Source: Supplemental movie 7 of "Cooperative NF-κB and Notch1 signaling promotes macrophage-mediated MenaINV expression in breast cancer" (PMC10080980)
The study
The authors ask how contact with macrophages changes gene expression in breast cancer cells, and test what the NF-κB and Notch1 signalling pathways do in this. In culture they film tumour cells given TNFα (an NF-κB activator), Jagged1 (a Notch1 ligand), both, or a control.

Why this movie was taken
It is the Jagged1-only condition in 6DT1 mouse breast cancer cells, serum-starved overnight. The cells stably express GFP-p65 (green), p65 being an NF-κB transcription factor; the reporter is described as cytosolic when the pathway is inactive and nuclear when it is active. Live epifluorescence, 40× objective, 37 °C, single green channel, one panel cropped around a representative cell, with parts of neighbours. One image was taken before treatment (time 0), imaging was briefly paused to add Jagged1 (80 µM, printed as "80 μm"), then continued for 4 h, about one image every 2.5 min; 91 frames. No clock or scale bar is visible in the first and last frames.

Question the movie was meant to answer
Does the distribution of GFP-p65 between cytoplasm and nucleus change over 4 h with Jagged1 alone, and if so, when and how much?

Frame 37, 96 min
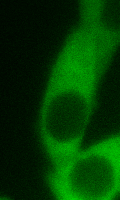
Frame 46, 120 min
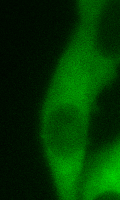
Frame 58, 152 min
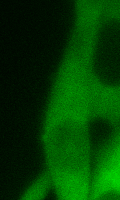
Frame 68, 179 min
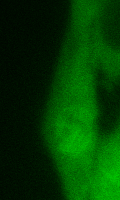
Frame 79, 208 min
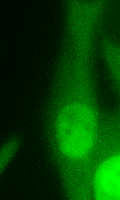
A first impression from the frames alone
Two-step entry: a private early step, then a second step shared with the touching neighbour. Seen: the central nucleus fills partway from about 112 to 136 min, holds near three quarters of its cytoplasm to about 155 to 160 min, then rises again. The lower nucleus stays dark through the first step and starts filling at about 152 to 157 min, close to the start of the central cell's second rise. The lower cell therefore starts about 40 min later but inverts only about 15 min later. Inference: the first step may be cell-intrinsic, or partly drift or thickness, and the second may be a common cue, possibly a cytokine released or relayed locally once the first cell is partly active. This would be a paracrine or contact relay, not one slow response.

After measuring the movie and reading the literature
Stepped p65 entry; shared neighbour cue not supported
In one filmed cell given Jagged1, the inflammation regulator p65 enters the nucleus in two steps about 50 minutes apart, but its neighbour starts before the second step and another adjoining cell never responds, so the film gives no good evidence of a signal passed between cells.

The decisive tests cannot be run here: many touching and distant pairs, blocked cytokines, and 3D imaging. What follows is one fully visible cell and its two neighbours.

Under Jagged1 alone the central 6DT1 cell takes GFP-p65 into its nucleus in stages (1 of 1 fully visible cell). Its nuclear/cytoplasmic ratio leaves 0.34-0.40 at about 110 min, reaches 0.77 by 139 min, holds 0.65-0.70 until about 163 min, then climbs through 1 at 171 min to about 2.1. Raw nuclear brightness pauses too, and moving or resizing the region leaves the second onset at frame 61.5-62.25. Two sigmoids beat one on four of five measures but not on the plain ratio. A softening at frame 46 and an edge broadening at frames 65-66 lie within the rises, so step height is uncertain.

The lower nucleus, seen only as a cap, shows no clear first step: divided by its rim it stays near 0.3-0.37 to frame 57. Its raw signal does creep up then, which counts against a strict claim. It jumps to 0.45 at frame 58 (152 min) and continues.

A shared second step fits poorly. The lower cell leads the central second rise by about 10-17 min (1 of 1 pair). The upper-right cell abutting the central one stays dark to 240 min, so 2 of 3 adjoining cells enter. In the other Jagged1-only movie, in human cells, 1 of 2 touching cells starts late and the other stays dark. In favour of a common cue, both nuclei accelerate around frames 63-66 and invert 8-16 min apart. Unequal receptor could rescue a relay; this is untested.

My reading, about 60% likely, is separate lags to the bath ligand with a cell-intrinsic pause in one cell. The pause's cause is unknown; feedback exists in these cells, since TNFa gives a pulse and TNFa plus Jagged1 dips and recovers, one cell each. The step itself did not repeat in movie 3 (0 of 1 entering cell).

The authors' MDA-MB-231 average has a flat stretch about 110-150 min and a second climb, not discussed in the passages read. Fig. S4A shows this film at 0, 17 and 240 min only. The nearest other paper opened, PMC5799375, already shows heterogeneous switch-like NF-kB entry and a paracrine second-responder scheme under another stimulus.

Verdict: observation confirmed, with the onset order as qualification; relay not supported, about 7%; low interest. The authors' uncropped mosaics could test pair onsets.

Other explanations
(1) Common late cue (secreted or contact) to the central and lower cells, about 10%. For: onsets 10-17 min apart; the central cell was partly active about 40 min before the lower started; shared acceleration around frames 63-66. Against: the lower leads the supposedly shared step; 1 of 3 adjoining cells stays dark; movie 3 pair discordant. Low receptor in the dark cell could rescue it, untested.
(2) Reverse relay, lower cell to central second rise, about 5%. For: the order fits. Against: 10-17 min is short for induced synthesis and secretion (inference); dark upper cell.
(3) Step or pause made mainly by focus, thickness, overlap, or the process touching the central cell around frames 54-65, about 20%. For: softening at 45-46, edge broadening at 65-66, overlap by the upper-right cell, plain-N/C fit indifferent. Against: raw nuclear signal pauses as well; rises begin before the softening (frame 42) and before the broadening (frame 62).
(4) Unresolved, about 5%. Negative-feedback pulsing is one form of the intrinsic explanation, not a separate rival: movie 6 (TNFa) gives a pulse (0.27 to 0.73 to 0.22) and movie 8 (TNFa+Jagged1) dips 2.5 to 1.15 and recovers, one cell each, so it is possible but untested here.

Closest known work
OPENED: PMC5799375 (passages): time-lapse of RelA-GFP mouse fibroblasts given poly(I:C) shows very heterogeneous, switch-like NF-kB entry that then stays nuclear for hours, and paracrine IFN-beta that sensitises second responders. Same: unequal all-or-none timing under one bath stimulus, sustained entry, and the relay idea. Differs: other stimulus and cells, hours-long sensitisation, blocked with antibody and knock-out there, no contact-pair onset test in the passages read. OPENED: PMC10080980 (source): same cells and ligand, late Jagged1 entry and a two-phase average. NOT opened, abstract openings only: PMC3152534 (model of NF-kB cytokine waves), PMC4608393 (digital NF-kB activation), PMC2848210 (GFP-p65 oscillation imaging), PMC3536753 (single-cell p65 under LPS), PMC6587483 (Notch1 fragment with p65). Left as new: one 6DT1 cell's stepped p65 trace under Jagged1 alone, with one earlier-leading neighbour and one silent neighbour; none of nine searches returned that.

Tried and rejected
Automatic lower-nucleus tracking jumped to the gap between cells (frames 49-53) and other cytoplasm (65-72); those rows were dropped and a fixed window used. The lower cell's raw creep over frames 41-49 was not counted as a step because the rim-normalised ratio is flat; out-of-focus rim light over a shallow cap could explain it, but so could a small real rise. The fixed-window upper-right trace mixed nucleus and cytoplasm; replaced by column profiles. Central N/C before frame 33 is unreliable (lower patch leaves the cell). In movie 3 the lower cell reads up to 0.59 near frame 12 and the upper 0.46 at frame 45 with no visible entry in the sheet, from cytoplasm-patch changes. Movie 8 frame 5 and the last movie 6 points (0.47-0.52) have doubtful ROIs. Plain N/C did not favour two sigmoids (dBIC 0.5). Pair-correlation test: not runnable.

